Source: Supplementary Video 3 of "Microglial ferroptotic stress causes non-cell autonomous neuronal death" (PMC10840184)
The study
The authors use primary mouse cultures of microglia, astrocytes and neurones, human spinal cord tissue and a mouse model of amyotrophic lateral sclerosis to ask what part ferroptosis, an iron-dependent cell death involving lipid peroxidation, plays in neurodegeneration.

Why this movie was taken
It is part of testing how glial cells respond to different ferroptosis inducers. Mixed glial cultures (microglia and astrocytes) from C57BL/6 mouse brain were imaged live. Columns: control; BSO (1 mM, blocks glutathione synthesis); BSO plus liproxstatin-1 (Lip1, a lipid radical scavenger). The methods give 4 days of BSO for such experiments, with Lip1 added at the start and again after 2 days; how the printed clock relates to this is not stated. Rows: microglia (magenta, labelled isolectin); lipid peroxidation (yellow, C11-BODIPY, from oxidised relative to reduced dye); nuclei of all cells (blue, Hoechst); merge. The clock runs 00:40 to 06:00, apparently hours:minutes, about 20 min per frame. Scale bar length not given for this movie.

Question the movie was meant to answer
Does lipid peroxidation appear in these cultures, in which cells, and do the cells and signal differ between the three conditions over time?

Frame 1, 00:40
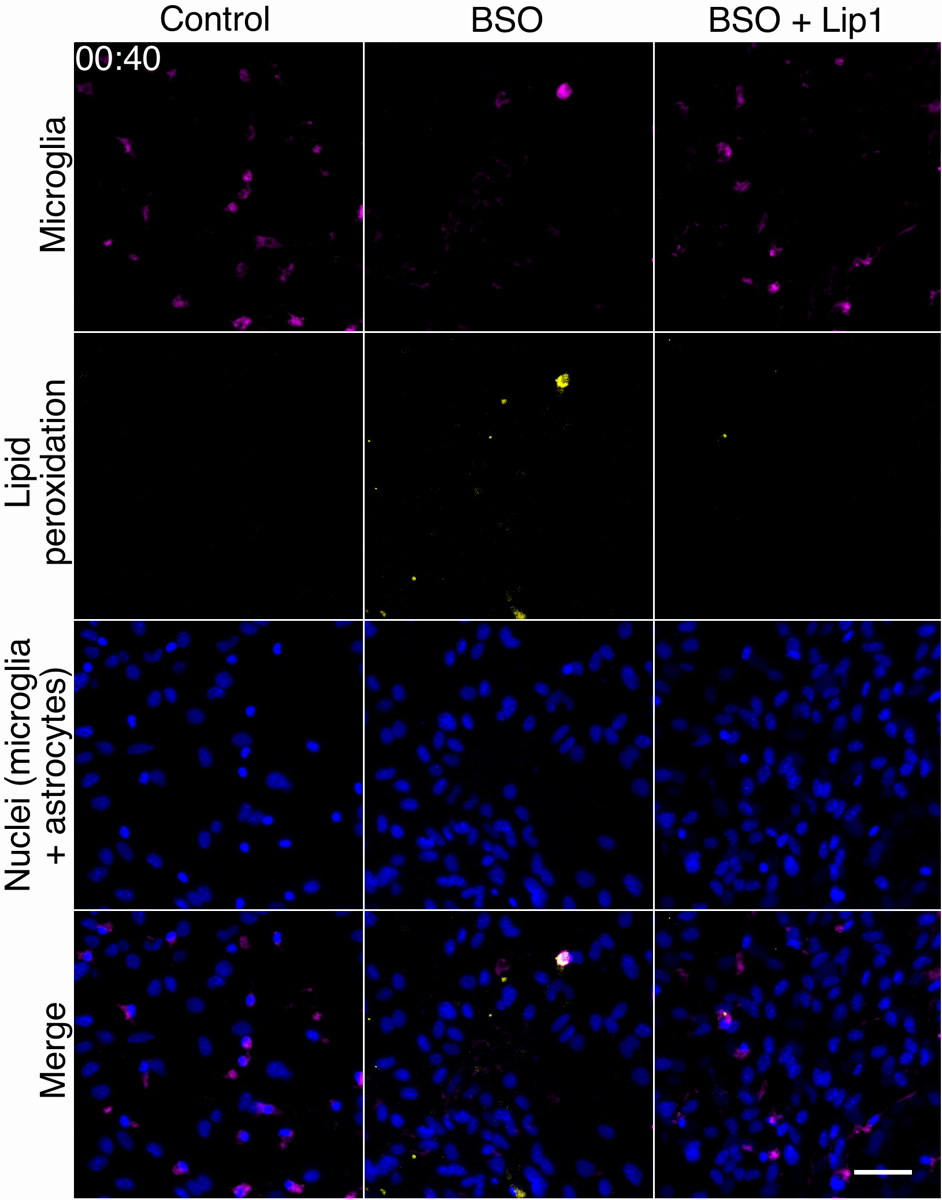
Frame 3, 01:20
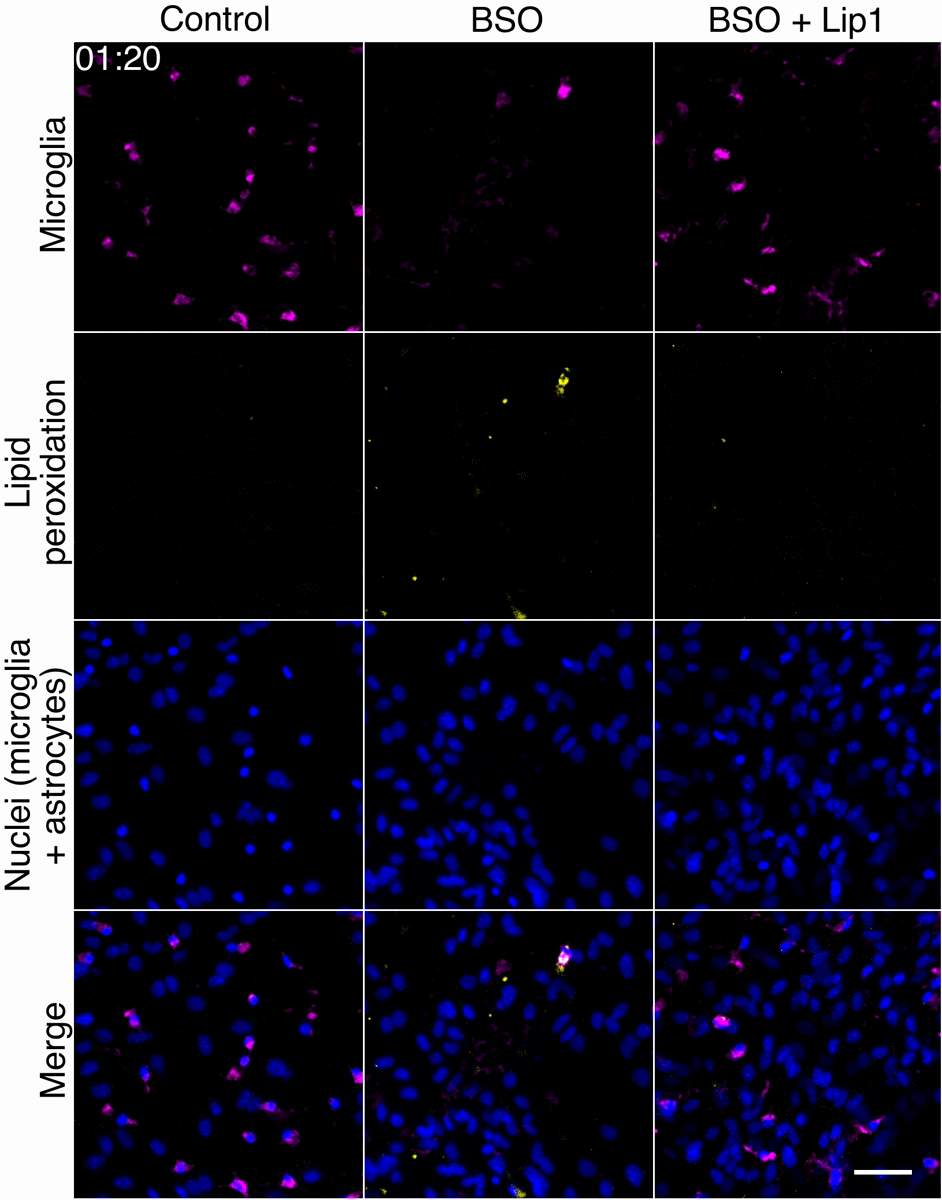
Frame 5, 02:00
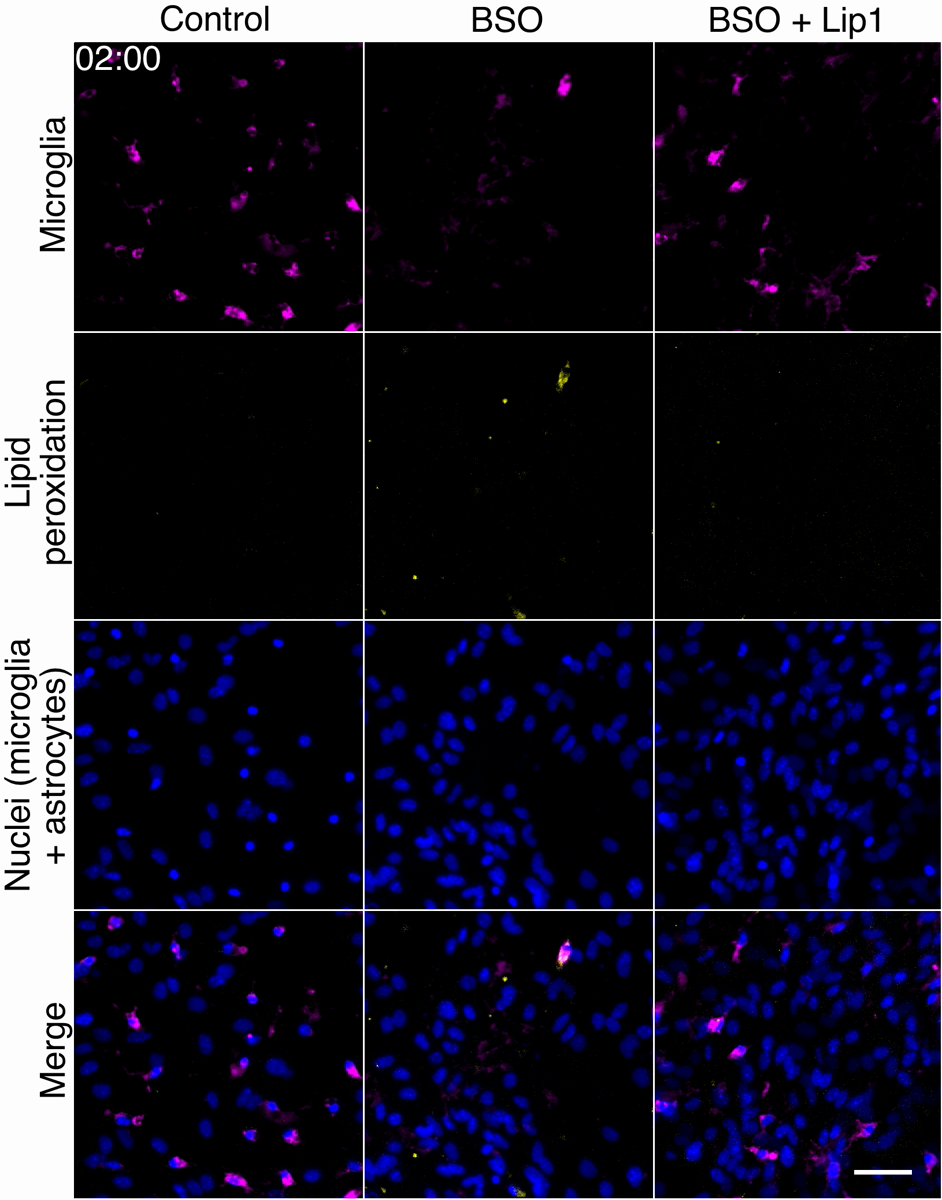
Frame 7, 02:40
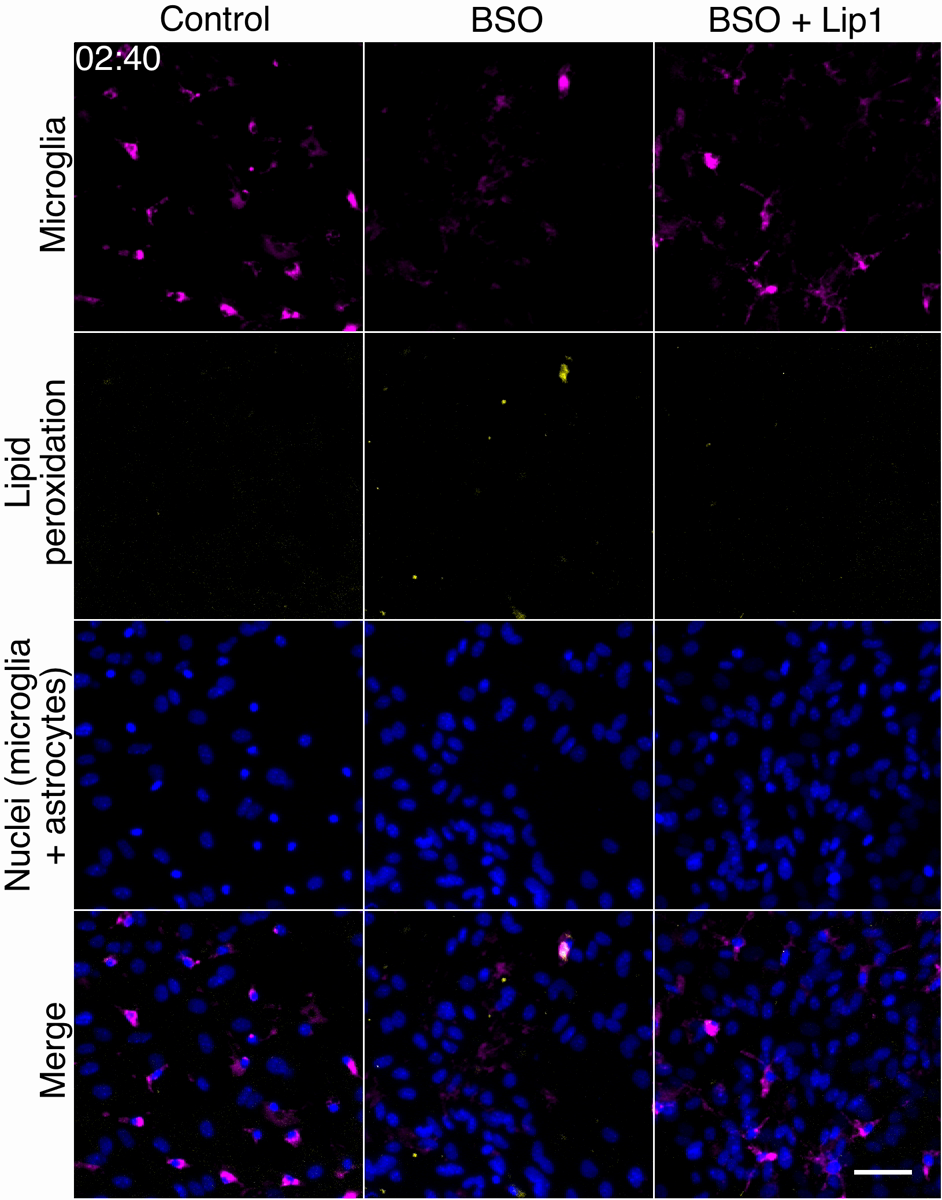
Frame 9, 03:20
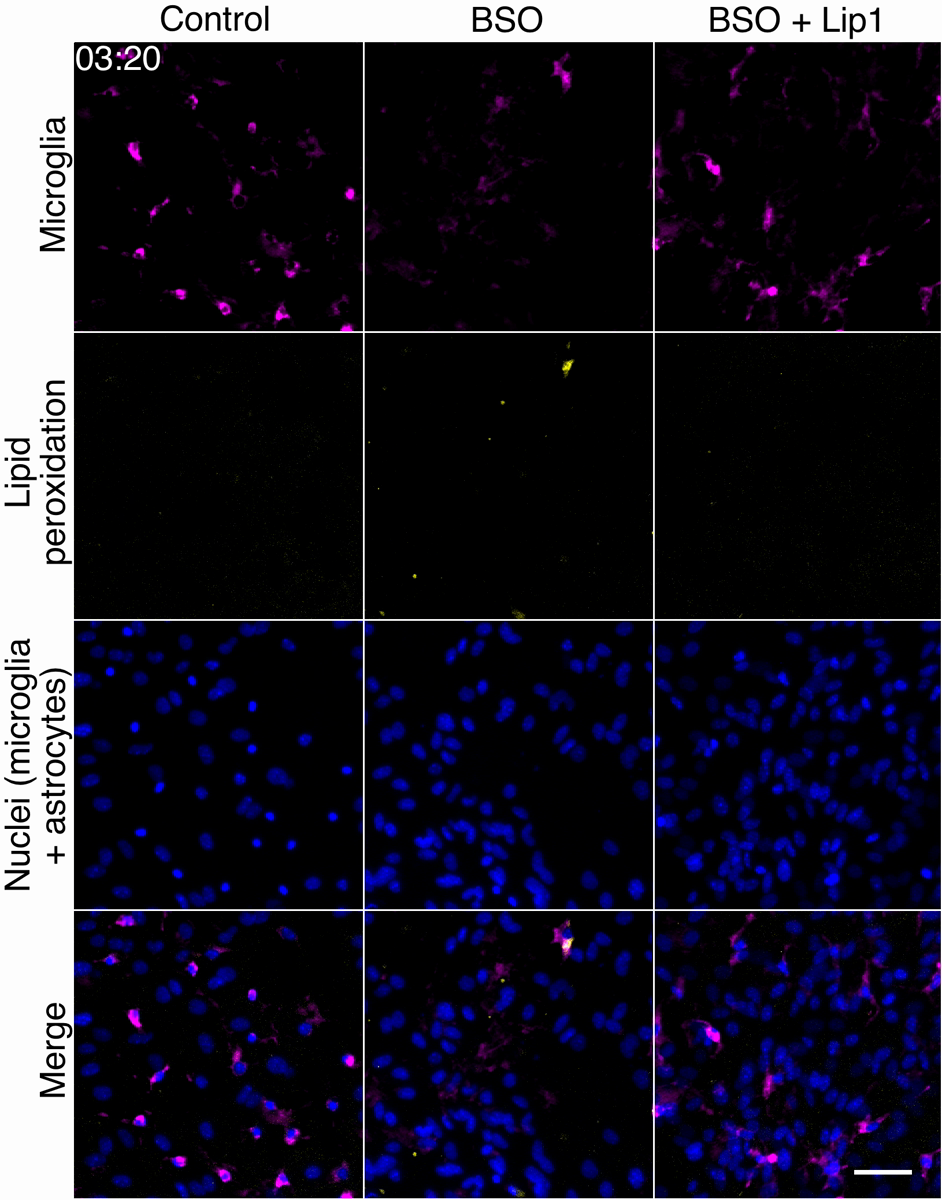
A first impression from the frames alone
A strongly peroxidised microglial cell stays alive, polarises and crawls for over five hours. Frames: the brightest microglial cell in BSO already coincides with strong C11-BODIPY oxidation at 00:40. It then elongates, puts a process ahead of its nucleus, grows a side lobe, advances about two nuclear diameters and keeps its isolectin and nucleus to 06:00. Known: in ferroptosis, propagating peroxidation normally precedes membrane rupture. Inference: a high oxidised-dye signal is not a sufficient mark of commitment to death. This cell may be a resistant survivor (for example using FSP1 or another GPX4-independent radical defence), may store oxidised lipid safely, or may have eaten the oxidised remains of neighbours. Because few microglia were left when imaging began, it could also be a selected, atypical cell.

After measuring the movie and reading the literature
One oxidised-looking microglial cell crawls as signal fades
In a dish where most brain immune cells had been lost, one cell that first looked heavily oxidised un-rounded and crawled for about five hours while its oxidation signal faded into granules, so it may have carried oxidised cargo or recovered, and one cell cannot show which.

What cannot be tested comes first. The movie has no death dye, no lysosome marker, no unstained control, no separate dye channels and nothing before 00:40, and it shows one cell in one BSO field. It cannot establish why this cell persists.

The observation is sound. After glutathione depletion a single bright microglial cell starts round and full of oxidised-dye signal, elongates, puts out a lobe and carries an intact nucleus 33 px, about two nuclear diameters, before settling back slightly. Drift is under half a pixel. It looks alive, though life is inferred from shape and movement.

The first reader missed that the signal does not last. Its sum falls from 27.4k to 10.0k and the positive part of the cell from 77% to 19%; what remains is clumped beside the nucleus and no longer follows isolectin. Once established, RSL3 signal in the mixed-glia movies fills 84-100% of the cell, and by eye many such cells round up. In fibroblasts too, oxidation precedes rounding (PMC8167089). Here the cell goes from round to spread.

I favour a living cell carrying old oxidised or autofluorescent material, possibly debris: macrophages do engulf ferroptotic cells (PMC8185102). But no engulfment is seen, and several measurements go against me. At frame 1 the cell is no more granular than some RSL3 cells at onset, and iron-treated cells stay similarly granular. All five stationary yellow objects in the field fade, to 19-82% of start, but this cell, at 40%, fades more than four of the five, and its starting value was clipped. Puncta in untreated microglia are far smaller. Control signal rises late without treatment, so the ratio is unstable. Recovery from real, sublethal peroxidation therefore stays open, at about 28%. Resistance through FSP1 is untested.

Crawling while oxidised is not unique either. RSL3-positive cells slow on average, yet some moved up to 32 um.

The broad lesson, that oxidised-dye signal is not commitment to death, is already in the source paper for RSL3 and for erastin plus iron. For BSO the paper gives survival counts and images; the panels in Supplementary Fig. 5 could not be displayed, so I know them by legend only. What is left as new is one followed cell, a modest addition to a known kind of result. Deciding it would need BSO cultures imaged from the first day with a death dye, a lysosome marker and an unstained control.

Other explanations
(1) Real sublethal peroxidation with recovery or resistance: about 28%. For: signal fills 77% of a round cell at 00:40, then falls more than 4 of 5 stationary objects while the cell spreads; the paper reports peroxidised microglia that were not killed. Against: all 5 objects fade too; no evidence for FSP1 or any resistance pathway. 
(2) Delayed death: about 10%. For: no death dye, movie ends at 06:00, isolectin and nucleus alone do not prove life. Against: cell becomes more lobed with time. 
(3) Display or ratio artefact: about 7%. For: only a processed ratio is shown; fall coincides with spreading of a thick round cell; control signal rises late without treatment (thresholded sum 0 to 13.9k), so the ratio is not stable. Against: 0 of 12-22 control and 0 of 8-20 BSO+Lip1 isolectin bodies are positive at the four times sampled, so plain bleed-through fails.
Movement is ordinary: control and BSO+Lip1 median 6.2 and 6.9 um/h (bar assumed 50 um).

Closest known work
Nearest, opened: PMC10840184 (the source), peroxidised microglia not killed by RSL3 or erastin plus iron; population level, not BSO, no cell followed. 
Opened: PMC8167089, single NIH-3T3 cells, C11-BODIPY oxidation precedes rounding and death; here shape goes from round to spread. PMC8185102, macrophages engulf ferroptotic cells through oxidised PE and TLR2; makes eaten cargo plausible, does not test it. PMC12827969, macrophages help ferroptotic cells recover and C11-BODIPY signal falls in living cells; those are cancer cells, and this supports rival 1. 
Abstract only: PMC13522479, viable neuronal cells under lasting ferroptotic stress; PMC11543782 and PMC12699879, lipid-laden microglia and lipofuscin as confounders. 
Left as new: one followed cell after BSO whose signal turns granular and fades while it spreads and crawls.

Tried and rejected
Rejected: drift, identity swap (continuous frames), nuclear loss, simple isolectin bleed-through. 
Not rejected: recovery. My first wording, that the cell's fade matches the stationary objects, was too strong: it exceeds 4 of 5. 
Not unique: crawling while positive. RSL3-positive cells slow (4.0, 2.9, 2.6 um/h at 100, 200, 500 nM against 5.8 in control; 3.3 against 4.6 in movie 5), but of 10, 13 and 12 positive tracks the largest net moves were 32, 24 and 16 um, and 15 um among 8 in movie 5. The yellow-positive BSO cell moved at 4.6 um/h over only 7 steps. 
Rounding in RSL3 was judged by eye; median solidity rises only 0.02-0.04. Automatic tracks split and merge. Movies 2 and 4 were not tracked. One neighbour drift check in a check merged with the moving nucleus and is ignored.

